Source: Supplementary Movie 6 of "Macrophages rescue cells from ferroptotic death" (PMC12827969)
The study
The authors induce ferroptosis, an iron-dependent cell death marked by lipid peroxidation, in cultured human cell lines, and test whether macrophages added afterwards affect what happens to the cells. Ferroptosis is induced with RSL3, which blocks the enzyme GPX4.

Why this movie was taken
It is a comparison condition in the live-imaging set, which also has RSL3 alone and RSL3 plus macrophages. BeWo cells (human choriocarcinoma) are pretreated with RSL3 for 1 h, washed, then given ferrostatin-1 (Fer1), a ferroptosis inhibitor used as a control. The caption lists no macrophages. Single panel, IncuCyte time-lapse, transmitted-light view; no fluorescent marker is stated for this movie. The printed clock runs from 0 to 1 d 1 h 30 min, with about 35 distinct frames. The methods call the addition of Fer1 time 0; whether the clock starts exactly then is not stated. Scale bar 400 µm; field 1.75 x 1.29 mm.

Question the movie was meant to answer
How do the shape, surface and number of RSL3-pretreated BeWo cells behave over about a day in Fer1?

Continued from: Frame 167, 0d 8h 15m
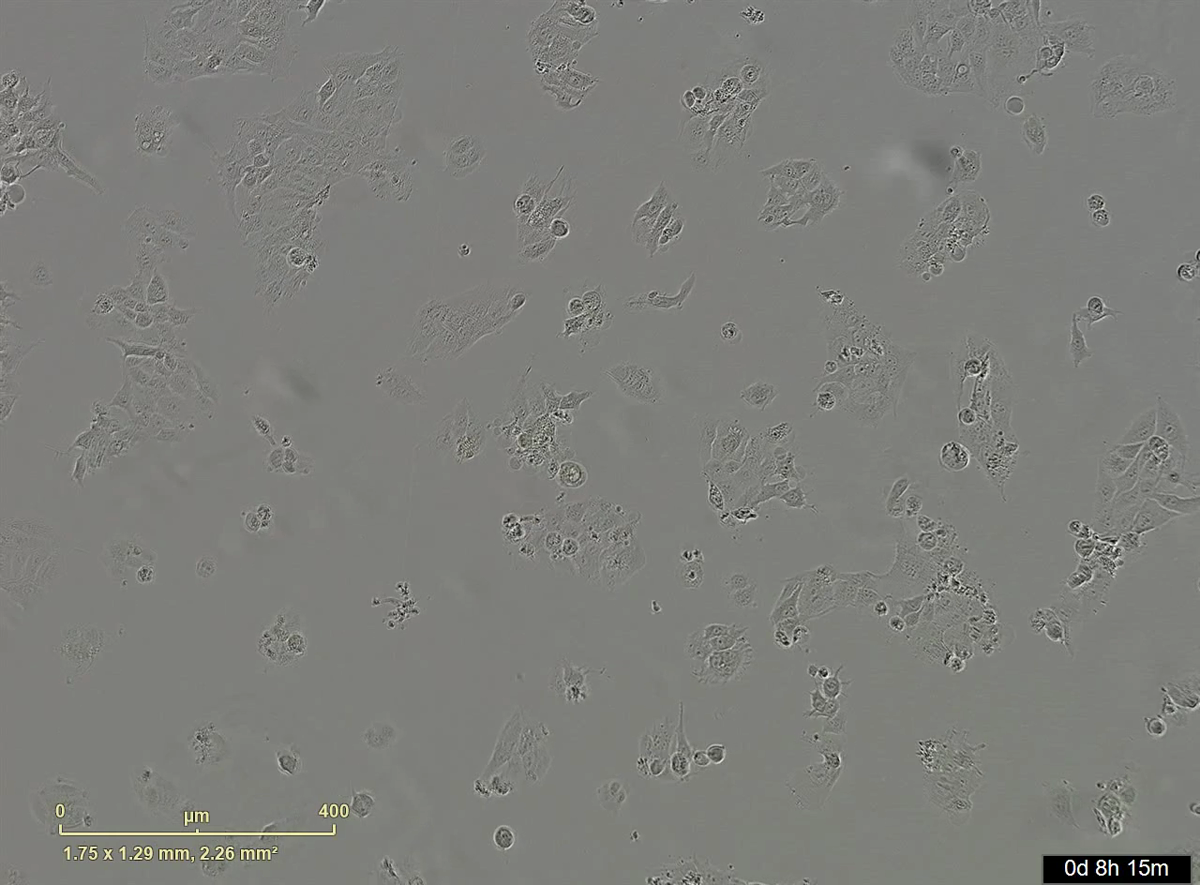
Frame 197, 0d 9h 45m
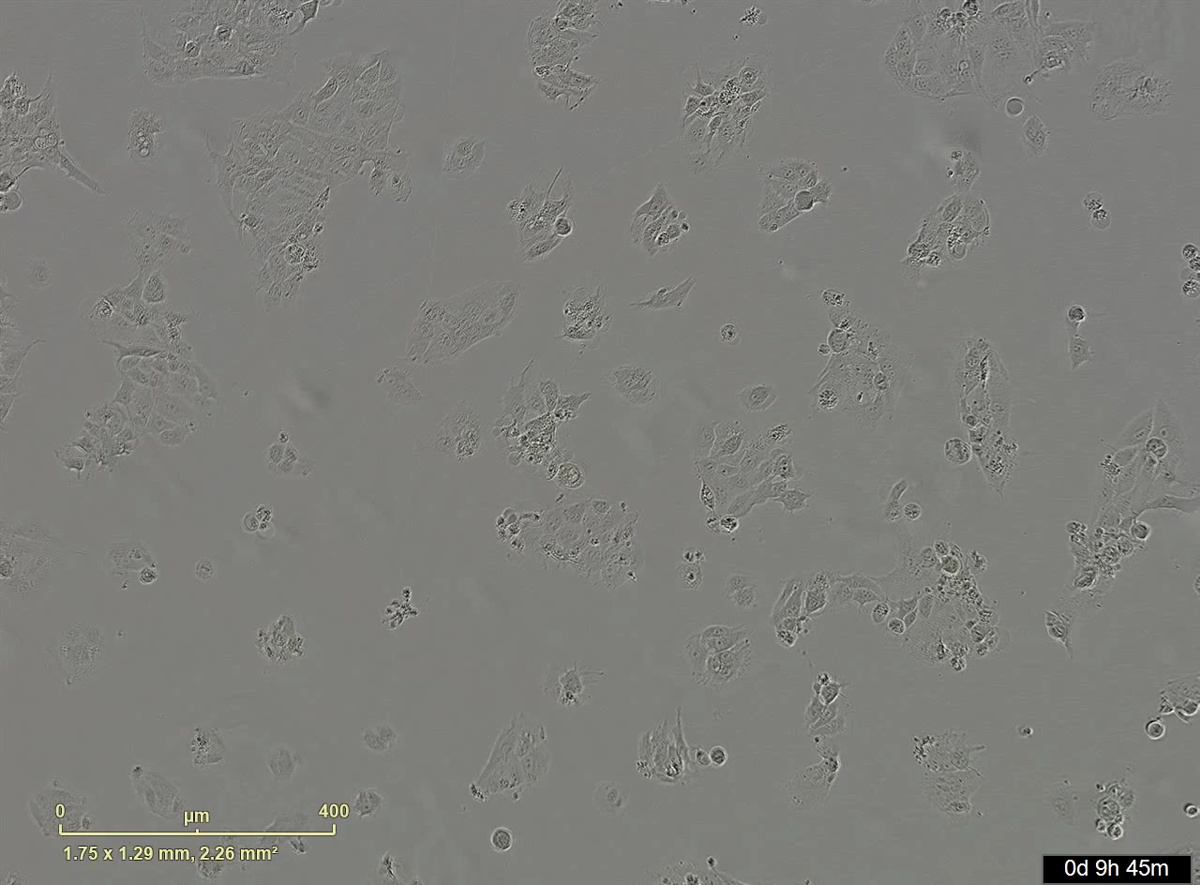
BeWo cells are rounding at some margins while other rounded cells flatten back down, so rounding alone is a poor marker of death here. In the small island near the top right of centre, whose cells were smooth and joined, one large sphere stood at the edge by 9 h and was paler by 9 h 45 min. The pointed central-right island has gained a similar sphere that persists. Mitosis or early ballooning could explain either; neither has split. In the top-centre colony, by contrast, the two equal bodies seen at 8 h 15 min had spread into separate angular cells by 9 h, which strengthens division there. The colony above the pointed island has pulled its flat, granular lower end into a compact clump, probably dying cells contracting.

The elongated island's refractile upper cell is no longer distinct, leaving flatter cells and a dark fold; it respread or detached. Its large neighbouring sphere is paler, making leakage plausible again but unproven. The round cell touching a spindle cell has withdrawn its processes. In the large right-edge island, a new granular patch by 9 h 45 min suggests sporadic loss continues under Fer1.

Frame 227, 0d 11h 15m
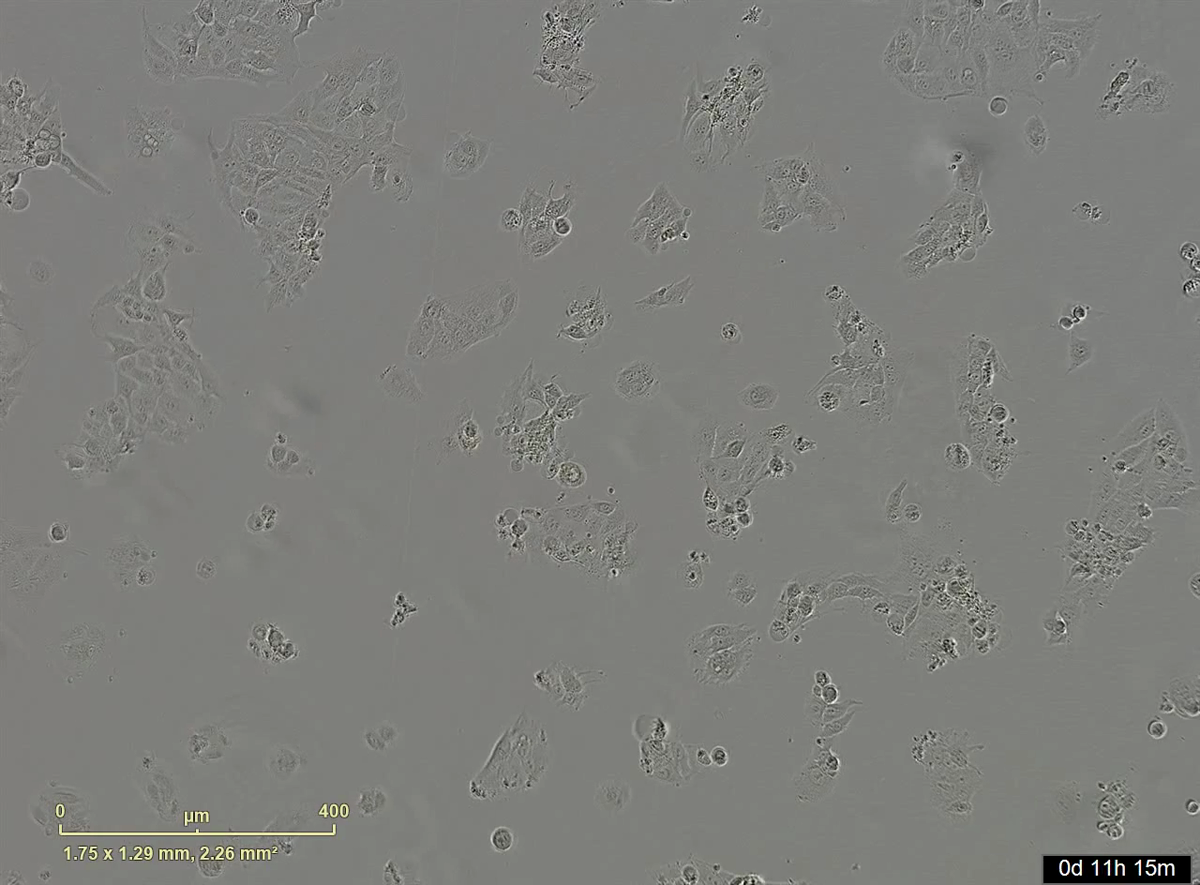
BeWo cells that had rounded up are now meeting different ends. In the small island near the top right of centre, the edge sphere was gone by 10 h 30 min and a thin flat margin had spread there, becoming pointed by 11 h 15 min. The newer sphere on the pointed central-right island likewise gave way to flat, angular cells by 10 h 30 min. Both favour respreading over ballooning, though a sphere could have detached and neighbours filled its place. In the large right-edge island, a round marginal cell has flattened, whereas the sphere near the tip broke into granules between 10 h 30 min and 11 h 15 min. The round cell touching the spindle cell has become two main adjoining round bodies, either division or fragmentation.

Late injury continues. By 11 h 15 min, the top-centre colony, one side of a flat island near the top right and a lone mid-field cell have condensed into refractile beads. In the lower mid-field, a small island has lost its long processes and carries a rounded swelling, probably a membrane bleb. The large sphere by the elongated island is again sharply outlined, weakening my leakage reading.

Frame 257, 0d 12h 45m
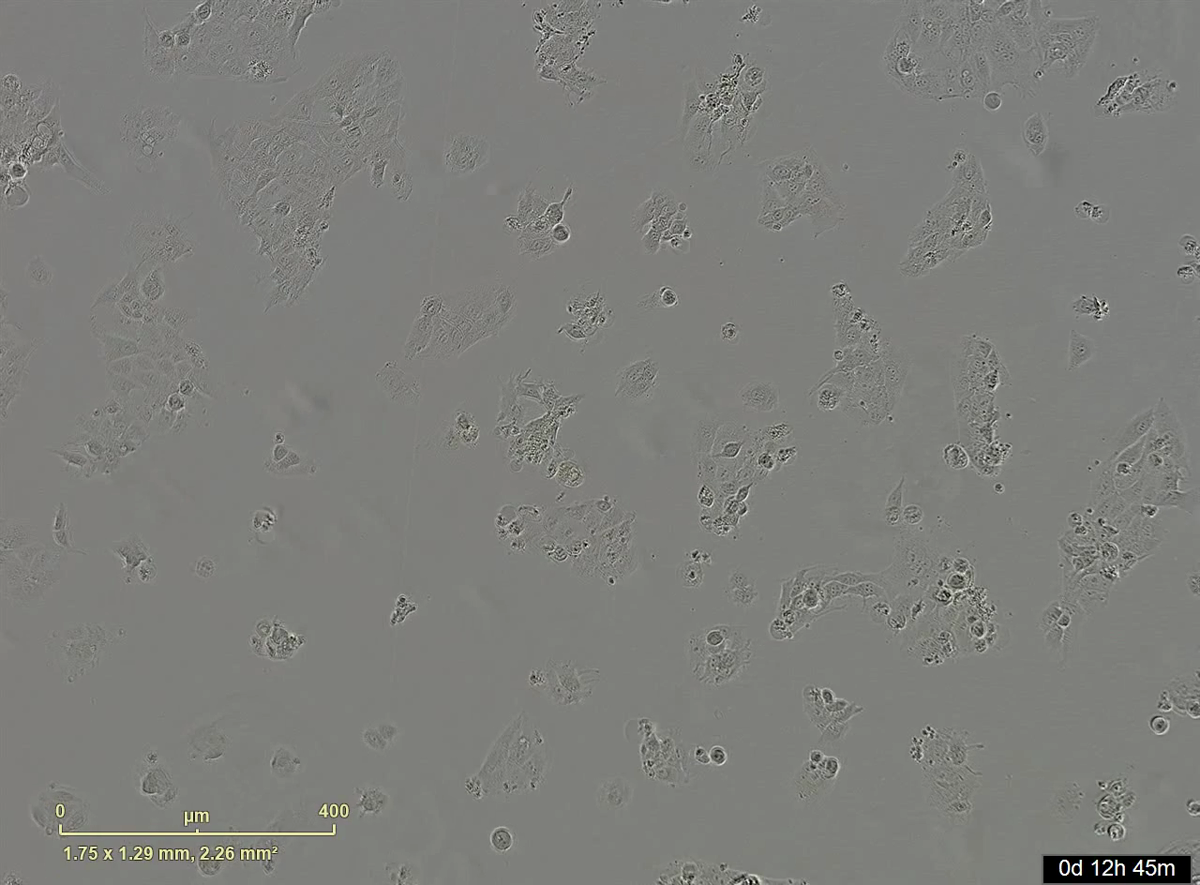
BeWo cells are dividing at one site while others contract and fragment. At the far left, a round cell present at 11 h 15 min was a pair of equal bodies by 12 h and two elongated, attached cells by 12 h 45 min; this sequence fits mitosis followed by daughter spreading, and shows that adhesion and actin still work. Beside the spindle cell near the right edge, the two round bodies took unequal paths: by 12 h one side had flattened with a tapered process while the other was beaded, and by 12 h 45 min an angular cell sits against the beads. One daughter of a division may have died, or one of two neighbours may have survived.

A lone flat mid-field cell rounded by 12 h, leaving a faint tail; lost adhesion with cortical contraction is likely, but its fate is undecided. In the elongated island, the refractile lower end has tightened and a small body lies just beyond it, probably shed debris.

The granular round body at the edge of the pointed central-right island has now lasted since about 3 h, when the spindle cell there was lost. That is far too long for ordinary mitosis and fits an uncleared dying cell, though its membrane state is unknown. Small islands at lower left have contracted into compact clusters, perhaps reversibly.

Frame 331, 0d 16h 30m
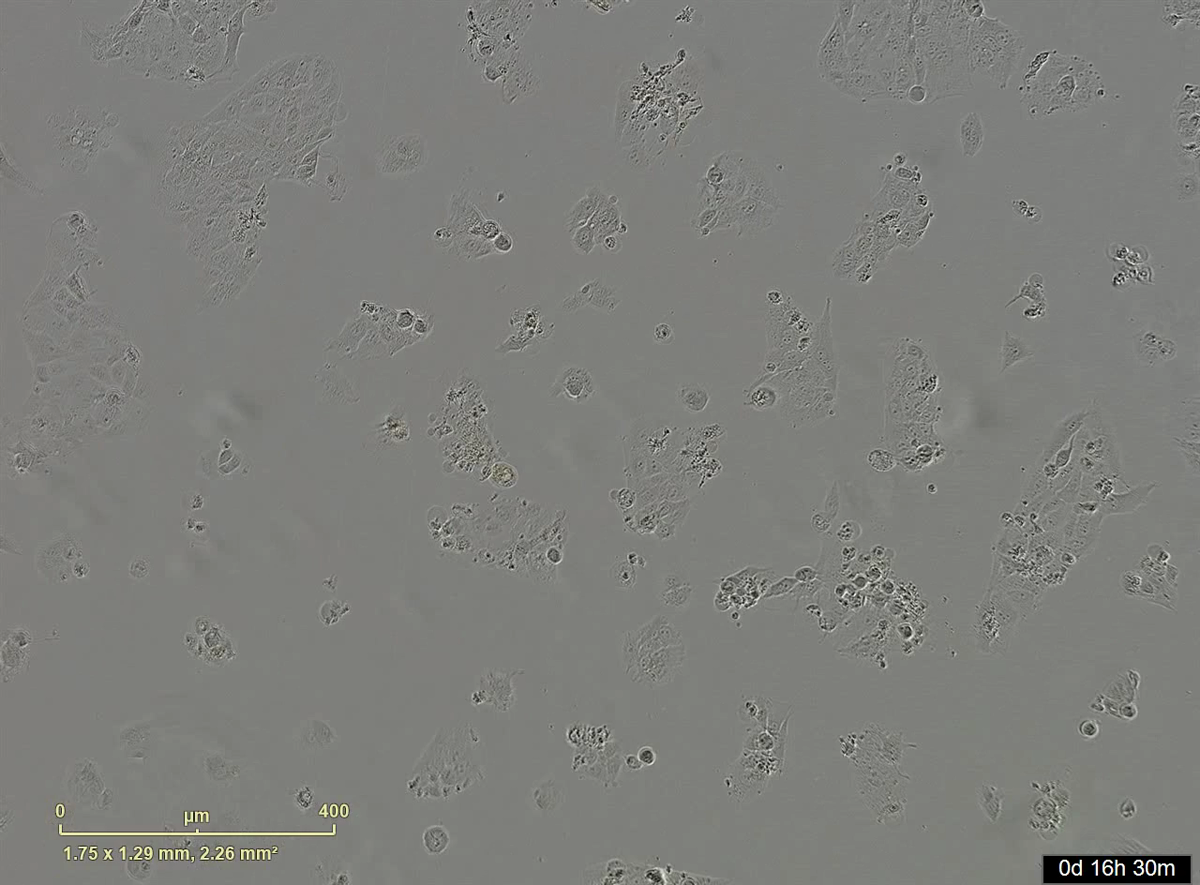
BeWo survivors are spreading around dead neighbours even this late, although some colonies keep losing cells. Near the top right, the island whose side condensed into beads is a broad flat sheet again, yet a refractile strip remains at its margin, so living neighbours spread while the dead part stayed. Beside the spindle cell, the flattened cell has drawn out a tapered process next to a granular remnant, and a clear bubble stands beside it, so at least one cell there is probably alive. In the lower mid-field, the small island with the swelling has a larger granular mass at that end while its other cells remain flat. Two compact groups at lower right of centre spread toward each other and joined by 15 h, re-forming epithelial contact, though cells of the lower group also turned granular.

Damage is heaviest elsewhere. In the mid-field colony with the long-lived bubbled cell, the last flat cells arched into a ring by 13 h 30 min and collapsed into a granular, beaded mass by 15 h, while the arched island at lower right contracted late as round bodies accumulated in its neighbouring colony. Such slow, local loss suggests lingering injury or another death route rather than spreading ferroptosis, but transmitted light cannot separate them. The pointed central-right island keeps its granular round body yet has extended a long, thin cell.

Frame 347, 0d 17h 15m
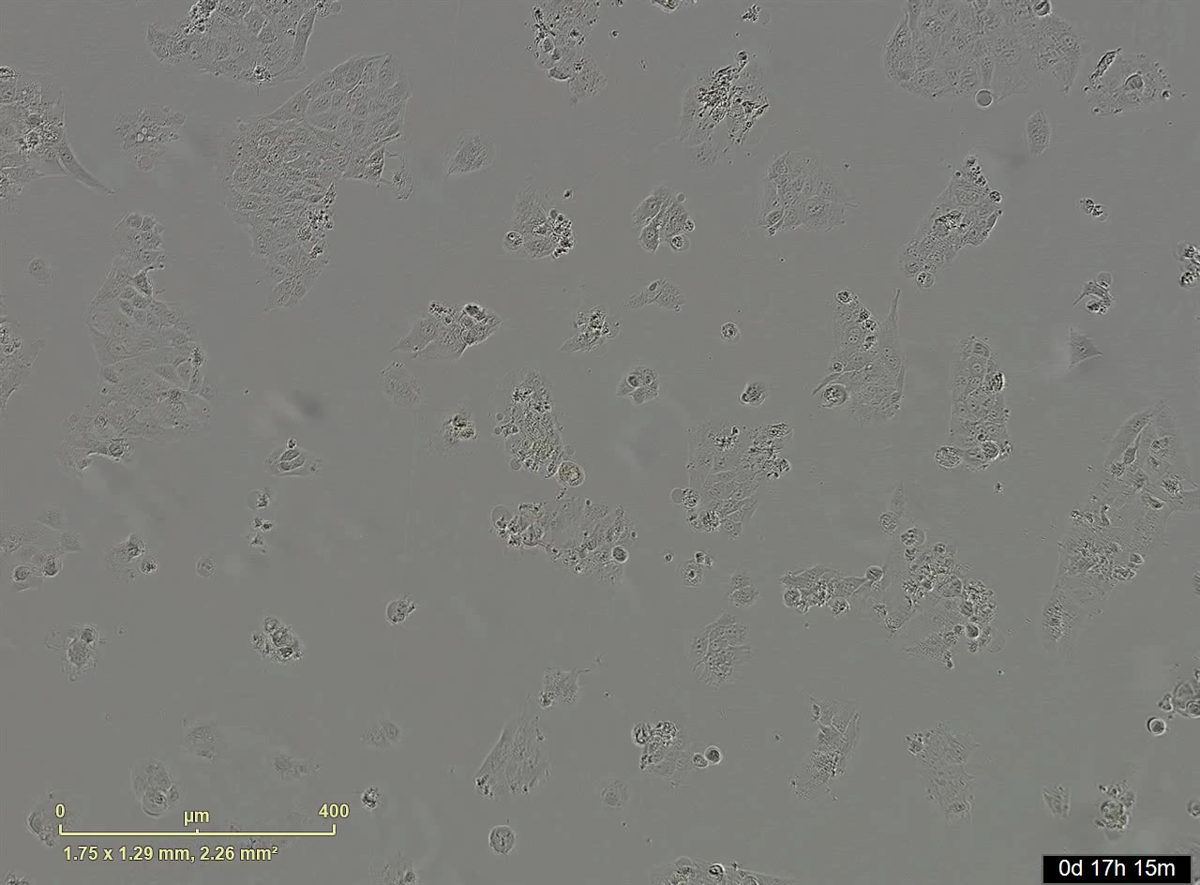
BeWo cells are moving both ways along the injury spectrum: some contracted cells relax again while others fragment. In the lower-right colony where round bodies had accumulated, fewer smooth spheres remain, and the bodies are now mostly irregular, granular clumps beside exposed flat sheet. Dead cells may have broken up or detached there. The contracted island beside it has relaxed, with low, spread cells visible again, and a small flat cell group left of top centre has become more angular. Both probably reflect renewed adhesion and actin-driven spreading.

By contrast, two smooth spheres on the small colony below that group have given way to dark beads, which fits fragmentation by apoptosis or late ferroptosis. Beside the spindle cell, the tapered cell keeps its process next to a granular remnant and a clear bubble, so a living cell appears to sit against a dead one.

The field was displaced by about 100 µm at 16 h 30 min and has now returned, so cells entering or leaving at the sides are not gains or losses in number.

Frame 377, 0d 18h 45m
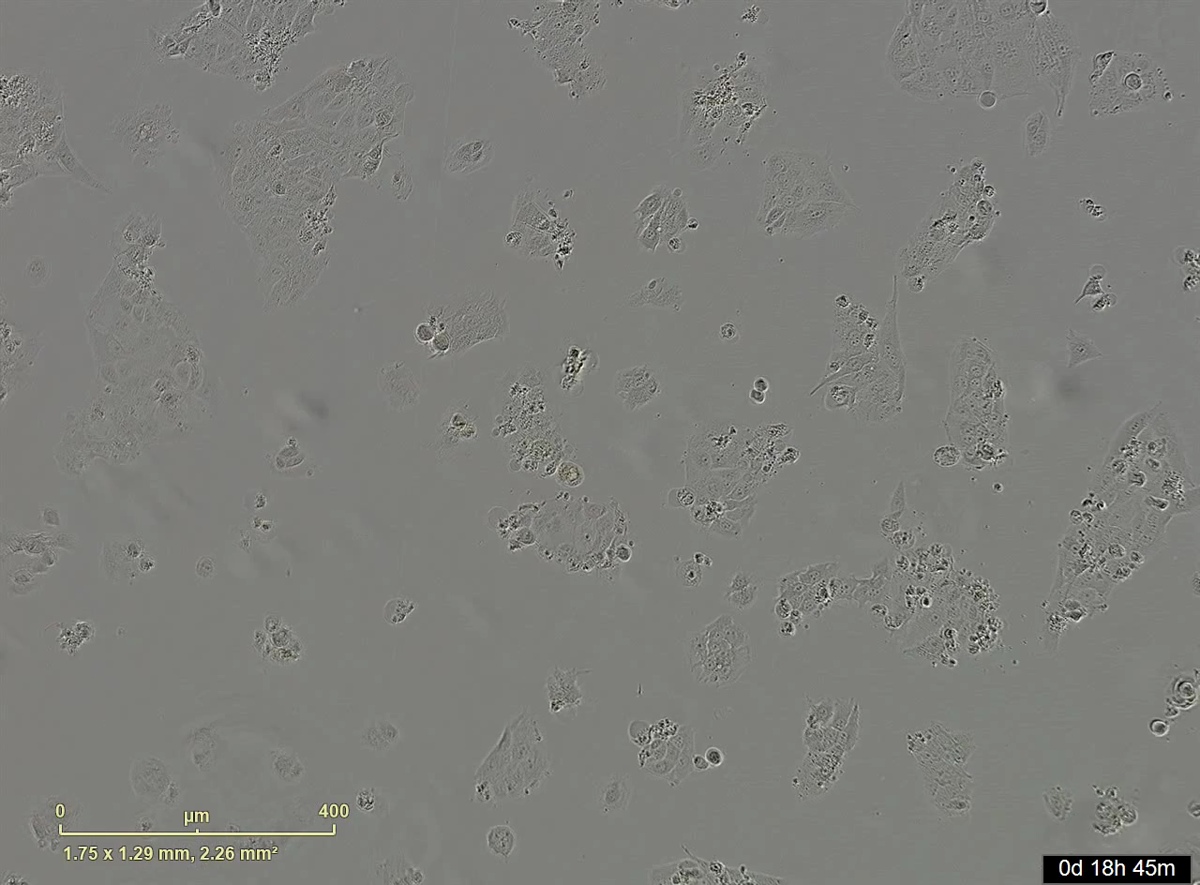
BeWo cells are re-forming epithelial contacts in some colonies while others keep shedding single cells. In the lower-right pair, the arched island pushed pointed cells toward its neighbour by 18 h, and flat cells with visible nuclei link the two by 18 h 45 min, so actin-driven crawling and adhesion still work beside the dead clumps. A beaded mid-field island has likewise opened into flat sheet with beads left at its rim, suggesting survivors spread beneath or around debris.

Loss continues too: the large right-edge island has gained scattered dark, refractile bodies, and a small, long-beaded colony above the beaded island has rolled up into one compact refractile clump. This is more than 18 h into the recording and stays patchy, so delayed injury or apoptosis seems likelier than a spreading peroxidation wave.

One lone round mid-field cell became two similar, smooth bodies within 45 minutes, possibly division, though an earlier such pair proved ambiguous. Beside the spindle cell, the angular, tapered cell is now clearly separate from its granular partner, which strengthens the case that it is alive.

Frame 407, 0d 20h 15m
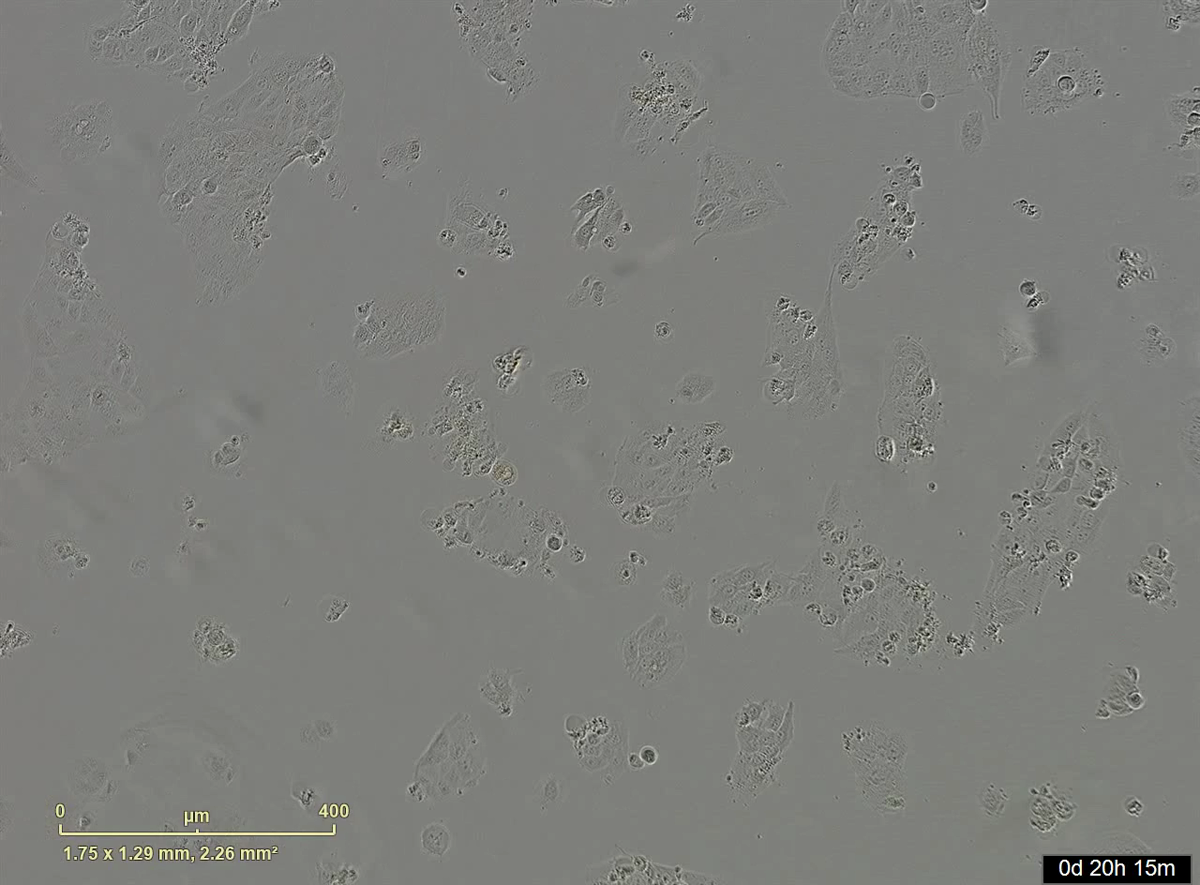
BeWo survivors are still respreading at about 20 h, while individual cells contract and remnants of dead ones come loose. The lone mid-field pair drew together by 19 h 30 min and by 20 h 15 min lay as one low, flat oval. That strengthens the case for viability, although rounding, division and daughter respreading cannot be separated from transient rounding of one cell. The mid-field island with beaded rims has also broadened into smoother sheet, implying renewed adhesion.

Contraction persists elsewhere. The angular cell beside the spindle cell withdrew its process and became a refractile sphere, again leaving its fate open. The large sphere at the elongated island has condensed into a sharper oval, which fits shrinkage better than continued ballooning.

A beaded clump appeared near the large right-edge island at 19 h 30 min and then shifted relative to its neighbours, so it is probably drifting debris rather than new local death. Another field shift makes edge counts unreliable.

